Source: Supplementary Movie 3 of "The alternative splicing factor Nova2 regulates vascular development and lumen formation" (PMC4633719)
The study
The authors ask whether Nova2, known from neurons, has a role in endothelial cells, using cultured cells and zebrafish embryos in which nova2 is knocked down with a translation-blocking morpholino or mutated.

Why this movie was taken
It is one of three time lapses of growing intersomitic vessels (control morpholino, nova2 morpholino, and this one). This Tg(fli1a:EGFP)y1 embryo was injected at the one- to two-cell stage with nova2 morpholino together with morpholino-resistant nova2 mRNA, to check the specificity of the morpholino. Green is EGFP in endothelial cells. Single panel, live embryo in agarose under anaesthetic, head left, dorsal up; the dorsal aorta lies ventral to the intersomitic vessels. Confocal stacks 60 µm thick (5 µm steps), 40x objective, shown as maximum projections. Filming began at 22 h post fertilization, one stack every 10 min for about 15 h; the printed clock runs from 0 to 55,800 s. No scale bar is given.

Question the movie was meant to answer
How do the intersomitic vessels and their filopodia behave over time in an embryo given both the nova2 morpholino and the resistant nova2 mRNA?

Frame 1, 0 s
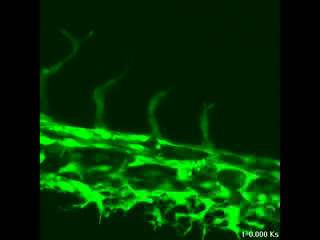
Endothelial cells, marked by fli1a-driven EGFP, are building the trunk vessels. From the dorsal aorta, one sprout per somite boundary climbs between the muscle blocks. In zebrafish generally, VEGF from the somites selects a tip cell that leads with actin-rich filopodia, while Notch signalling holds its followers back as stalk; those filopodia are not needed for migration itself but are needed for neighbouring tips to join (PMC7387577). On reaching the dorsal roof of the neural tube, tip cells branch toward head and tail and join their neighbours into the dorsal longitudinal vessel, and the sprouts later open lumens.

The experiment asks whether morpholino-resistant nova2 mRNA lets this programme run when the embryo's own nova2 translation is blocked. Normal-looking growth would argue that any defect with morpholino alone comes from losing Nova2, though only comparison with the other two movies can settle that.

At 22 h, sprouting is under way and follows the head-to-tail order of somite maturation. The most anterior sprout has already forked at its dorsal end, the next two bend tailward partway up, probably following the chevron-shaped boundary, and the second of the four already sends a very faint process dorsally from its bend; the rearmost is a short stalk with a small forked tip. The sprouts are slender, with few resolvable filopodia. Ventrally, axial endothelium forms a denser network, and its lower, probably venous, edge bristles with protrusions.

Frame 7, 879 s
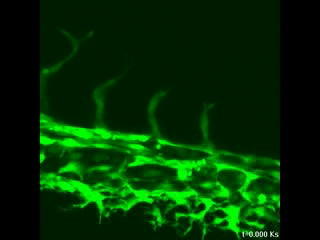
The endothelium has not been sampled again: the printed clock still reads 0.000 Ks, so this is the same 22 h stack held on screen, and no developmental time has passed. Every sprout tip, the anterior fork and the ventral protrusions keep the same shape and position; the slight sharpening in the axial network is video compression settling, not cell remodelling.

The stillness therefore does not mean that the sprouts have stalled or that the rescue has failed. In other zebrafish time lapses, endothelial filopodia extend and retract within minutes, so an unchanged set of protrusions is what one stack shown repeatedly would give. Even once the clock moves, stacks at least 10 min apart will follow sprout advance and branching well, but will miss many short-lived filopodia.

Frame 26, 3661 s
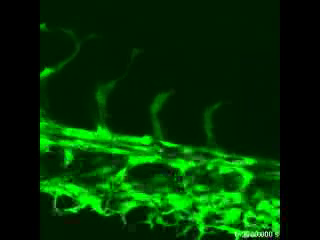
The tip cells are now exploring and advancing unevenly. The second sprout has lengthened its thin dorsal process and flared its end near the level of the anterior fork, while its thicker body, probably holding the nucleus, stays at the bend. This suggests the front leads and the cell body follows.

The rearmost tip lost its fork, shortened to a spindle by about 1,800 s, then sent out one tailward process by 2,700 s. That looks like trial and retraction, perhaps actin-driven, before it settled on the bent path its neighbours follow. The third sprout thickened distally but barely advanced. The anterior sprout's headward arm has extended almost to a bright patch entering from the next segment, possibly an early dorsal connection.

The aorta bulges where the second sprout leaves it, perhaps a stalk cell moving in, and the ventral protrusions have rearranged into new loops.

The clock advances in 900 s steps, so the stated 10 min is probably the pause between stacks rather than the full interval; filopodia are sampled sparsely.

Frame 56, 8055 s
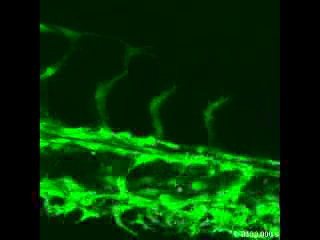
The dorsal longitudinal vessel is starting to assemble as neighbouring tip cells make contact. The anterior sprout's headward arm has joined the bright patch from the next segment, and by 8,100 s a faint strand links its tailward arm to the second sprout, whose tip has also sent a process tailward. In other zebrafish work, filopodial contact precedes stable VE-cadherin junctions; this strand shows contact at most, not a lumen. EGFP now fills the anterior fork while the stalk below thins, so cytoplasm, perhaps a cell body, has probably moved into the junction.

The two rear sprouts lengthen only slightly and stay at mid-height, perhaps held near the horizontal myoseptum.

Ventrally, a spur below the aorta shortens and is gone by 7,200 s. Farther tailward, a bridge to the lower network forms by 4,500 s, then thins dorsally as its bulk shifts ventrally, perhaps an endothelial cell moving toward the vein. The bulge beneath the second sprout flattens without a bright body climbing, weakening my stalk-cell suggestion.

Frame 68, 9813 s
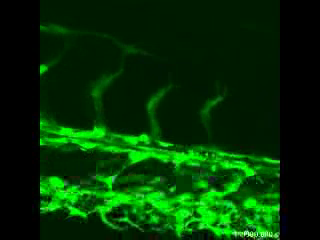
The dorsal contact between the anterior and second sprouts is holding and being reinforced. The faint strand of 8,100 s is a thicker, continuous EGFP-filled bridge by 9,900 s, as expected if filopodial contact has matured into a junction and cytoplasm is filling it; no lumen is evident. The second sprout's tip also extends its tailward process toward the third segment, where it has no partner yet.

The rear sprouts gain little height, but their tip cells are searching dorsally. The rearmost raises a faint process by 9,000 s and two by 9,900 s, when the third also has one. This suggests that they are paused rather than inactive, probably before turning upward.

EGFP-rich endothelium bunches at the aortic roots of the second and third sprouts. That revives possible stalk-cell recruitment, although no body has climbed. Between these sprouts, the ventral bridge is now a thread ending in a triangular cell, while another bridge farther tailward thins. Both could reflect aorta-to-vein cell segregation, known from other zebrafish work, but cell identity is unlabelled.

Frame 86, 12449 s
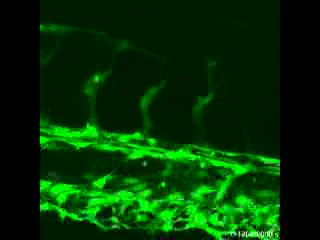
The rearmost tip cell has ended its mid-height pause, supporting the idea that its search was preparing an upward turn. It extends a faint dorsal process by 10,800 s, which by 12,600 s is one longer shaft with a flared end, while the cell body stays at the bend. The front again leads, probably by actin-driven protrusion. The third sprout's bulk lags, but its faint process nears the second sprout's lengthening tailward arm; contact is not clear.

In the second sprout, the single thickening resolves into two swellings by 10,800 s, perhaps two nuclei after division or neighbouring cells separating.

Ventrally, the thread joining the triangular cell to the aorta breaks between 10,800 and 11,700 s. The cell stays ventral, compact, then re-extends a short dorsal process. That fits release from the aorta toward the vein, although its fate is unmarked. The tailward bridge persists as a thick, straighter strap, so separation is uneven. Small round EGFP-positive bodies remain between the axial layers, where a few were already visible several stacks earlier; they may be detached cells or fragments.

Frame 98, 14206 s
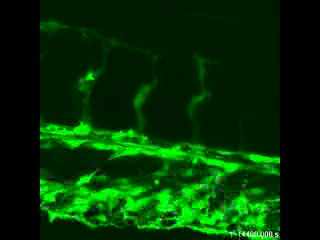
The dorsal longitudinal vessel is extending tailward by one segment. The second sprout's tailward arm and the third sprout's dorsal process, whose contact was unclear before, now look continuous at a small shared node by 14,400 s. The link is thin, so it probably represents tip-cell contact rather than an open tube. The third sprout's thick body remains below at the bend.

The rearmost tip cell has switched from climbing to branching. Its shaft thickens, a tailward arm appears by 13,500 s, and by 14,400 s it has a two-armed end with a headward point as well, though neither arm has met a neighbour. Behind it, a faint line rising from the aorta lengthens, probably the next sprout.

Ventrally, the thick tailward bridge thins into strands by 13,500 s, and at 14,400 s it is too fine to tell whether it still reaches the aorta. The triangular cell elongates beside the vein, while the aortic floor extends a pointed process toward it. Contacts may still be probed after release.

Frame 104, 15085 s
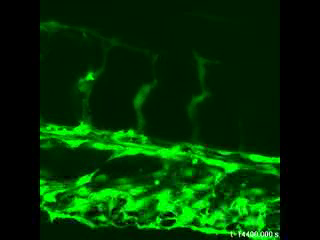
The endothelium has not been sampled again: the printed clock stays at 14,400 s, so no developmental time has passed. The sprouts, dorsal links and rearmost two-armed tip are unchanged, which says nothing about whether growth has paused. The apparent sharpening of the axial network is compression settling within one stack.

The clearer view does settle more of the ventral reading. Toward the tail, a strand from the lower network reaches up to, or almost to, a wedge-shaped thickening on the aortic floor, so a thin tether probably remains there. Farther headward, the triangular cell's dorsal process and the pointed process from the aortic floor face each other across a gap, so that release still holds. Together, these sites suggest that the axial vessels are separating unevenly, with some endothelial contacts persisting while others have broken, although a projection can make cells at different depths appear joined.

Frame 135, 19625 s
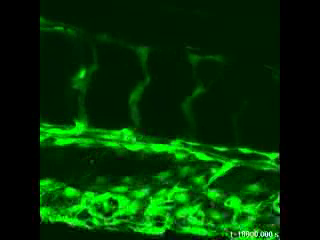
The third sprout's dorsal link is being consolidated, which strengthens the tip-contact reading. By 17,100 s EGFP fills the shaft up to a broad triangular junction continuous with the second sprout, so cytoplasm, perhaps with a cell body, has probably followed the leading process. Headward, the dorsal vessel shows two parallel strands by 18,900 s, which could be lumen walls or left and right vessels superimposed.

The rearmost tip's tailward arm thickens while its shaft thins, suggesting that cytoplasm shifts into the branch, and from 18,000 s a faint oblique process rises from its bend toward that arm. At 17,100 s the second, third and rearmost sprouts each show a fine headward process that is gone one stack later, as short-lived filopodia would be. Behind them, the next sprout reaches mid-height and bends tailward like its predecessors.

Ventrally, the triangular cell and the facing aortic process both retract by 16,200 s and the cell rounds up on the venous side. Release there is nearly complete, although hair-fine strands still hang across the gap at 18,000–18,900 s. The tailward wedge becomes a stout pointed process, its tether thinning or breaking, while the lower network opens into rounded loops, probably plexus remodelling.

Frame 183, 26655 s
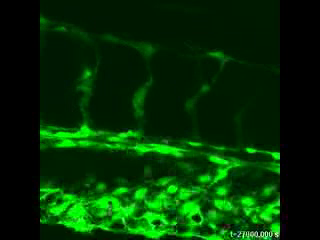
The rearmost sprout is building a second route to the dorsal vessel. The faint oblique process now runs from its bend to the tailward arm and closes a small loop with the original shaft. By 24,300 s the oblique limb carries more EGFP than the shaft, which dims without disappearing, and EGFP concentrates at the new dorsal junction. Cytoplasm or a cell body has probably shifted into the new limb; whether the old one will be pruned is open, and flow is not visible.

From this junction, a thin tailward process reaches the neighbouring dorsal patch by 27,000 s, probably making contact. The headward link remains too faint to confirm, whereas the second-to-third dorsal link has thickened. At 23,400 s only, a bright hooked form juts headward from the third sprout's body and is gone one stack later; it could be a brief protrusion or a labelled cell moving past during the stack. The following sprout's body stays near mid-height beneath a thin dorsal process.

Ventrally, the stout process lengthens until 21,600 s, then shortens around a compact body that shifts ventrally on a thin dorsal tether. This suggests a cell still leaving the aortic floor, so separation there remains incomplete.

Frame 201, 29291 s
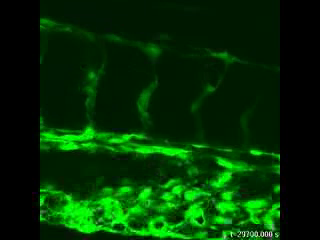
The endothelial cell on the aortic floor is loosening its attachment. Its dorsal tether breaks up by 28,800 s, and at 29,700 s the compact body lies just ventral to a narrow gap, close to neighbouring cells of the lower network. The remaining wedge flattens along the aorta, as it might if tension on the strap were lost. This fits stepwise aorta-to-vein segregation, although the two stay so close that a thin link could persist, and arterial or venous identity remains unmarked. The lower plexus keeps rounding its loops.

Dorsally, the endothelium consolidates rather than extends. The rearmost sprout's oblique route is now clearly the stronger, with the old shaft at its faintest but still detectable. Faint headward strands from its junction now almost bridge to the third sprout, making contact more likely.

The second sprout shows a short headward process only at 28,800 s, perhaps a brief filopodium. A weakly EGFP-positive cell appears along the dorsal vessel from 27,900 s and is seen farther tailward in each later stack. The following sprout remains at mid-height, with a faint dorsal process. Tissue drift tailward accounts for the shared displacement of all sprouts, not migration.

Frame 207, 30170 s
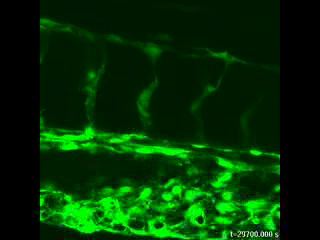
The endothelium has not been sampled again: the printed clock stays at 29,700 s, so this is the same stack held on screen and the unchanged sprouts do not show that growth has paused. The sharpening of the ventral plexus is compression settling, not cells rounding up or loops opening.

In the clearer view, a narrow dark gap separates the wedge on the aortic floor from the compact body below it, which supports loosening there, although a very thin tether could be missed. Dorsally, the rearmost sprout's headward strands resolve as fine, probably filopodial processes, and one runs as a very faint strand to the third sprout's tailward process with no clear break. Contact between these two tip cells is therefore likely, but so thin that it cannot yet be called a stable junction. The following sprout does have a thin process above its mid-height bend, consistent with a tip cell probing dorsally before its body follows, as its predecessors did.

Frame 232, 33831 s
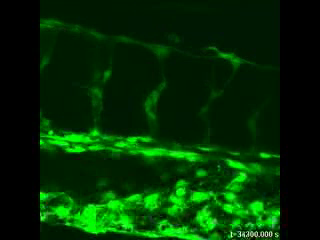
The endothelial sprouts are mainly redistributing cells and joining their dorsal ends. In the second sprout, the upper headward swelling fades while a new one forms on the adjoining dorsal shaft from about 32,400 s, as if a cell body were moving dorsally, although the two could be separate cells. At 34,200 s this sprout also sends out a straight headward process about a third as long as the distance to its neighbour, absent 15 min before. The third sprout's body develops a darker core between brighter edges, possibly an early lumen, but no flow is visible.

The strand between the third and rearmost sprouts is continuous by 31,500 s, so they are probably in contact. The rearmost junction thickens, and the old shaft is again a distinct line beside the oblique route, so both limbs of the loop persist.

The weakly EGFP-positive cell above the third junction rounds up, becomes lobed and moves on tailward, perhaps a migrating non-endothelial cell such as a macrophage. Ventrally, the cell below the aortic wedge extends a blunt headward protrusion at 31,500 s and retracts it by 32,400 s, staying close to the wedge. The plexus loops appear to narrow, and the following sprout's body remains near mid-height.

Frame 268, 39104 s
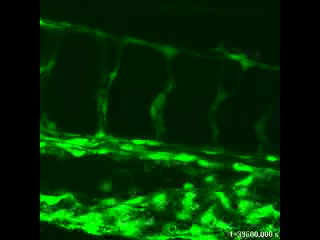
The endothelial sprouts are remodelling along their length rather than growing taller. The second sprout has lost its long headward process by 35,100 s, so that process lived less than about 30 min, and the sprout then narrows while EGFP strengthens in the shaft above its upper swelling. That swelling keeps about the same height, so the dorsal cell movement I suggested earlier has not continued. The third sprout's upper neck thickens and its body keeps brighter edges, still compatible with an early lumen. In the rearmost sprout, the threadlike base thickens from 36,000 s, probably as cytoplasm or a cell shifts ventrally. Its oblique limb weakens and the original shaft is now the stronger at mid-loop, reversing their earlier balance.

The weakly EGFP-positive cell reaches the rearmost dorsal junction by 35,100 s and is seen there until 38,700 s, having probably crossed about two segments in under three hours.

Ventrally, a blocky plexus cell extends a hooked tailward process by 36,900 s, and its body becomes an oblique spindle by 39,600 s, as expected if protrusion guides migration. The cell below the aortic wedge elongates and meets the wedge's tailward tip, so that site is not fully separated. A small cell becomes distinct at the end of the thick aortic floor, perhaps another one segregating. The following sprout's body remains at mid-height.

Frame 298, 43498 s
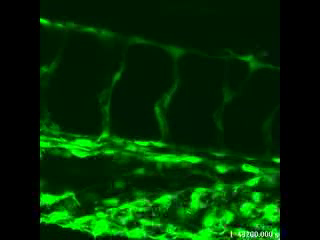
The aortic floor is releasing another EGFP-positive cell, supporting my suggestion of a segregating cell. The small cell starts almost touching the end of the thick floor, and by 43,200 s it has rounded up across a clear gap, moving tailward and slightly ventrally beyond the shared tissue drift. This is about 34 h, when other zebrafish work describes blood stem cells emerging from the aortic floor, so haematopoietic emergence is now as plausible as movement to the vein.

In the plexus, the spindle cell extends fine processes that appear to bridge neighbouring cells by 41,400 s; the links then break up and the spindle is no longer distinct by 43,200 s. Contact was brief.

The third sprout's broad body resolves into two overlapping strands below a stronger neck, so elongating, sliding cells now explain its bright edges better than an early lumen. In the rearmost sprout, the thickened base fades, leaving separate upper and lower EGFP-rich regions; both dorsal routes remain faint.

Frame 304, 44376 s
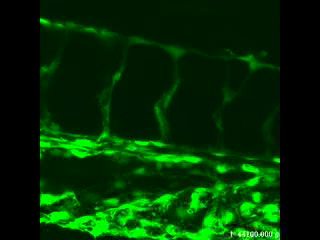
The endothelium has not been sampled again: the printed clock stays at 44,100 s, so this is the same stack held on screen, with the embryo at about 34 h. The sprouts, axial vessels and plexus stay in place, and that stillness does not mean that remodelling has paused.

The clearer view supports separation of the rounded cell, because a gap still lies between it and the thick aortic floor; whether it is blood-forming or venous remains open. The third sprout keeps two strands meeting at its bend, consistent with overlapping cells. The rearmost sprout's oblique route is a fine, nearly continuous thread to the dorsal junction, with the original shaft beside it, so neither route can be called lost. The finer plexus texture is compression settling, not new protrusions.

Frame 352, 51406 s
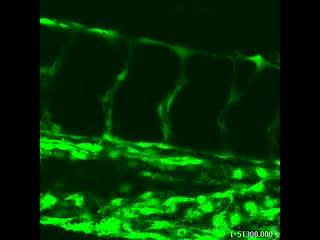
The endothelium is reorganising along the axial vessels more than it is sprouting. A tall plexus cell leans over by 46,800 s, and a small round cell is distinct beside it by 47,700 s. Neighbouring cells then stretch into a nearly continuous strand that runs tailward to meet the aortic wedge, probably venous wall being assembled from the plexus, although venous identity is unmarked.

The rounded cell below the aorta is actively migrating: after keeping its place while a faint process or fragment lies on its tailward side from 46,800 s, it fills out in that direction by 50,400 s and is compact again farther tailward by 51,300 s, a step of about a quarter of a segment beyond the tissue drift. Protrusion followed by body transfer fits crawling, not passive release, but does not settle its fate. Its tailward neighbour also shortens and rounds.

Dorsally, the rearmost sprout keeps both limbs of its loop, with the original shaft clearer and the oblique route a fine thread. Fine processes at its junction shorten by 51,300 s as the junction compacts. The third sprout keeps two overlapping strands; the following sprout is leaving the field near mid-height.

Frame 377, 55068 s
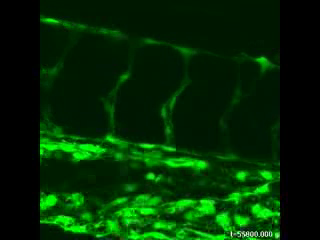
The endothelial network is ending the recording, at about 37.5 h, by refining existing connections rather than adding new sprouts. In the rearmost sprout, the loop persists: the original shaft is the stronger limb and the oblique route remains as a thin line to the dorsal junction, about half as bright, so neither has been pruned. At the second sprout's bend, the endothelium gathers into a triangular headward protrusion by 54,000 s while the shaft beside it narrows, probably local cell reshaping. The third sprout still shows two overlapping strands, with no clear lumen.

The rounded cell below the aorta now moves only with the tissue drift, so its crawling was episodic. The end of the thick aortic floor swells into a knob, possibly another cell rounding up, while the plexus's small round cell merges visually with its neighbours.

Dorsal linking therefore proceeded with nova2 mRNA present, but rescue can be judged only against the other two movies.

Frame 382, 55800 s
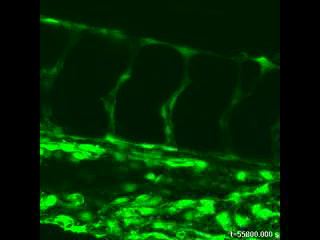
The endothelium has not been sampled again: the printed clock stays at 55,800 s, so this is the final stack held on screen, and the unchanged sprouts do not show that the vessels have become quiescent. The sharper outlines in the plexus are compression settling, not cell remodelling.

The clearer view confirms one reading. In the rearmost sprout, a faint thread still runs obliquely from the mid-shaft to the dorsal junction, beside the original shaft, so both connections persist. Left and right vessels overlapping in the projection could imitate such a pair, but the oblique limb was seen growing from this sprout's bend.

Ventrally, the knob remains continuous with the thick aortic floor, so no release is shown. A headward plexus cell has a ring-like profile, which could be endothelium curving around a small space, though a projection cannot establish a lumen. The recording therefore ends with dorsal links present but open, perfused tubes undemonstrated.

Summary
Fli1a:EGFP-positive endothelial sprouts climb from the dorsal aorta along somite boundaries, then branch and join neighbours dorsally. In other zebrafish work, VEGF guides tip cells and Notch restrains their followers. At 0 s (22 h) only the most anterior of four sprouts had forked. The front usually led while the thicker body lagged at the bend. The anterior and second sprouts were linked faintly by 8,100 s and more robustly by 9,900 s; the second and third appeared joined by 14,400 s. The rearmost sprout paused, climbed by 12,600 s, branched by 14,400 s and probably reached its tailward neighbour by 27,000 s; its headward link was a continuous strand by about 31,500 s. From 18,000 s it also built an oblique second limb, and the resulting loop lasted to the end. Remodelling then replaced extension: the third sprout resolved into two overlapping strands by about 43,000 s. Meanwhile most bridges between the axial vessels broke, one tailward contact persisted, and a rounded cell separated from the aortic floor near 43,000 s. At 55,800 s (37.5 h) dorsal links persisted, without demonstrated lumens or flow.

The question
Partly. With morpholino and resistant mRNA present, the four leading sprouts rose, branched and formed dorsal links, as the frames at 0, 12,600, 14,400, 31,500 and 55,800 s show. Filopodia are answered poorly. Some tip-cell processes became stable contacts. Others were brief: headward processes on three sprouts at 17,100 s, and on the second sprout at 28,800 and 34,200 s, did not persist into the next stack, so they lived less than about 30 min. Clock steps of 900 s and faint, compressed signal prevent counting or timing the rest.

The two companion movies give single-embryo comparisons. In the control, sprouts with many short tip processes joined dorsally by about 28,800–36,000 s. With morpholino alone, one sprout stayed near mid-height to the end while its neighbours joined on either side. No sprout followed throughout failed in that way here, which is compatible with rescue. One embryo per condition, differing in starting stage and brightness, cannot establish it.

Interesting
First, the rearmost sprout's loop: the oblique limb was the brighter from 24,300 to about 33,000 s, then the original shaft regained the lead, and both were present at 55,800 s. A control sprout also formed a side-branch loop, near 28,800 s, which had opened by 36,000 s, whereas a morpholino-only sprout kept three parallel dorsal branches. Looping itself is therefore not specific to this treatment; slow pruning might be. I am sure of the loop and unsure of the cause. Counting loops and their lifetimes across many embryos, with a junction marker and angiography, would test it.

Second, separation of the axial vessels was uneven. Bridges were still breaking at about 25 h, and one cell below the aortic wedge still met it late in the movie. In wild-type trunk, arterial and venous cells segregate by about 22 h (PMC11441982), so this may be a more tailward level, or a delay. The rounded cell near 34 h later moved a quarter of a segment; venous segregation and blood stem cell emergence are both open. Photoconverting single cells, with runx1 or cmyb and arterial or venous reporters, would distinguish them.

Third, the following sprout's body stayed near mid-height from about 18,900 s until it neared the field edge, but a thin dorsal process ran toward that edge, so its tip may have gone farther than the field shows. A control sprout also stayed near mid-height for hours before leaving view. The lag of the body is clear; incomplete rescue is only one explanation. Comparing matched somites in a wider field, including unimaged siblings and nova2 mutants, would help.

